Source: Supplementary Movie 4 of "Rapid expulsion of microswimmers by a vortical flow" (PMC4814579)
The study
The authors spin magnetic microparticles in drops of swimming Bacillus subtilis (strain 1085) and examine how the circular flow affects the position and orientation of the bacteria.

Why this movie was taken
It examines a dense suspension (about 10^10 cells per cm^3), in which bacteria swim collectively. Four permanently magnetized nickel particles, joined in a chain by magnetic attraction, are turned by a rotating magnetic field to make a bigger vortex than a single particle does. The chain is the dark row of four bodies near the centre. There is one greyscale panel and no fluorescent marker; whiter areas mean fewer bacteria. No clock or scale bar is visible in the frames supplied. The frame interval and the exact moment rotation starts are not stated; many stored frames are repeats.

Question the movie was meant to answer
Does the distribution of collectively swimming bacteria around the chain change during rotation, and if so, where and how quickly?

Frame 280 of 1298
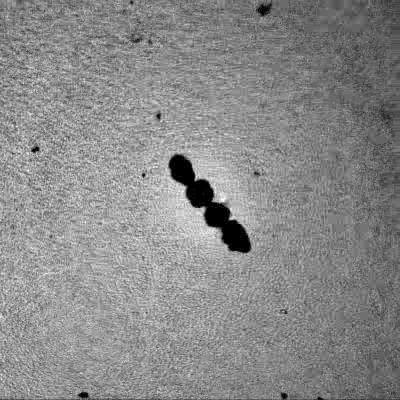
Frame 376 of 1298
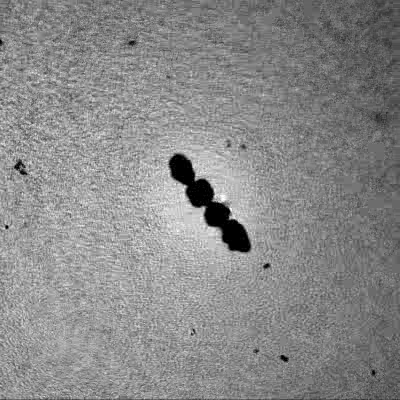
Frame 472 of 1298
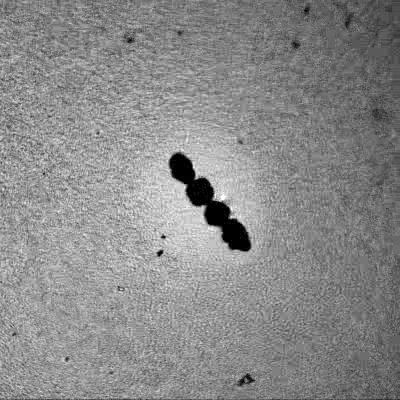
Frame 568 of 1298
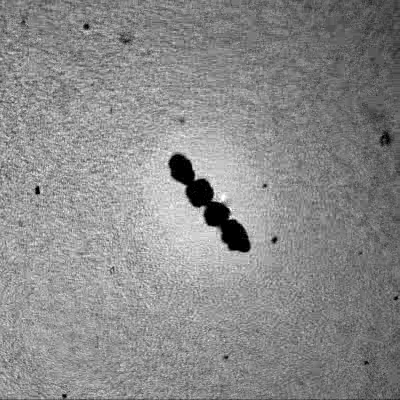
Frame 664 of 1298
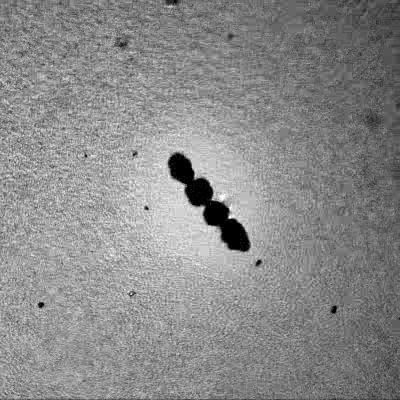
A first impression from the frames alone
The core's area grows almost steadily, then at about half the rate once the middle has emptied. Seen: bacteria thin around the spinning chain and the pale zone passes the swept circle, in a suspension whose collective swimming might have mixed the cells back. The noted half-depth edges are a little over half the chain's reach at 280, 1.05 at 664, 1.13 at 760 and about 1.33 at the end. Squared, they give an area growing by about 0.2 reach-squared per 100 frames up to about 760, and only about 0.09 afterwards. Inference: nearly constant area growth resembles a front whose outward speed falls as one over distance. The later slowing could mark the radius where shear no longer beats random and collective reorientation, so mixing sets a limiting core size. Caveat: while the middle is still brightening, half-depth is measured against a moving maximum, and this could mimic a change in growth law.

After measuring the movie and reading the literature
Clearing around spinning chain widens, then slows
The patch that swimming bacteria leave around a spinning metal chain widens and then widens more slowly, a curve the original paper already plots; the exact growth rule and the moment of slowing depend on how the edge is drawn.

When the nickel chain spins, swimming Bacillus leave the middle and a pale disc spreads past the swept circle. I masked the chain, averaged brightness round the rotation centre and followed fixed-brightness contours and half-depth.

What failed comes first. Early growth of area in proportion to time is not robust. Averaged round the circle, radius-squared is the best of three laws in 6 of 6 far-corrected measures and 4 of 6 raw ones, and in 11 of 12 baseline and threshold choices. But it wins in only 4 of 8 sectors and at 2 of 4 thresholds in Movie 3. The rate also falls from 0.24 to 0.14 reach-squared per 100 frames with threshold, so the edge broadens and there is no single front.

What survives is slowing. Late growth is slower at 7 of 7 fixed thresholds, in 8 of 8 sectors and 12 of 12 baseline choices, so the moving maximum is not the cause. Its form is unclear. Half-depth breaks at frame 770-810 with ratio 0.4, but other contours, baselines and sectors break anywhere from 500 to 1140, and smooth synthetic curves give similar false breaks. Late brightness drift shared by core and far field (r = 0.97) exaggerates it. Movie 3 shows weaker slowing and is the same experiment, so there is no independent repeat.

The paper already shows this. Fig. 2c,d draw the edge over 50 s at 2 and 5 Hz, both bending over; squared, my eye-read points slow to 0.35-0.42 of the early rate. At an assumed 30 frames per second frame 740 is about 25 s, where the 5 Hz curve bends. The text says rotational diffusion limits the zone, and Fig. 1d plots that limit for single particles. I found no area law or break in the text I read.

The cause is untested. The 2 Hz zone is larger and slows at about the same time but a larger radius, opposite to the single-particle trend. Yet a crude version of the paper's model also gave larger 2 Hz zones by 48 s. It slowed only with strong rotational noise, where the zone was far too small, and sped up at the paper's noise level; 0 of 4 runs matched both size and slowing. Gradual weakening of outward drift remains my best inference, about 60%.

So this restates a published curve. What is left as new is a fit of area against time, and that fit is fragile.

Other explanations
1. True two-stage law with a limiting radius near 1.1 reach: for, two-line fit best at half-depth; against, break scatters 500-1140 with threshold, baseline and sector, and smooth surrogates mimic it. About 12%.
2. Brightness-to-density or common-mode brightness drift: for, core/far r = 0.97 after frame 800, contours seem to shrink, ratio shifts with baseline and file; against, slowing survives correction in 5 of 5 thresholds and is in the authors' plot. Changes the size of the effect; sole cause about 10%.
3. Moving-maximum half-depth artefact: fixed thresholds slow too (7 of 7 raw); under 5% as sole cause.
4. Refilling from the drop's bulk, or crowding by expelled cells: for, outer brightness falls slightly, mixed with global drift; no direct test. About 13%.

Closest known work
PMC4814579 (opened; source and nearest): same chain experiment, edge against time plotted and slowing, size limit attributed to rotational diffusion. What is left: fitting area against time, and finding that the fit is threshold- and direction-dependent. PMC9728977 (opened at search passages): swimming bacteria in time-periodic flows; no cleared disc growing round a rotor. PMC7351478, PMC6668461 (abstract openings only): bacteria in shear flows, no vortex clearing. Six searches showed no area growth law.

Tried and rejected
Moving maximum as sole cause (fixed thresholds slow 7 of 7). Sharp break (smooth surrogates mimic it). Robust area-linear law (4 of 8 sectors; 2 of 4 in Movie 3). Power law in r-squared with free onset: worse than two-line fits. 2 against 5 Hz as a test of a shear-limited radius: not decisive, since my Dr = 1 model also gives larger 2 Hz zones by 48 s. Model as proof of mechanism: 0 of 4 runs matched size and slowing. Movie 5 as control: unusable, view darkens overall.

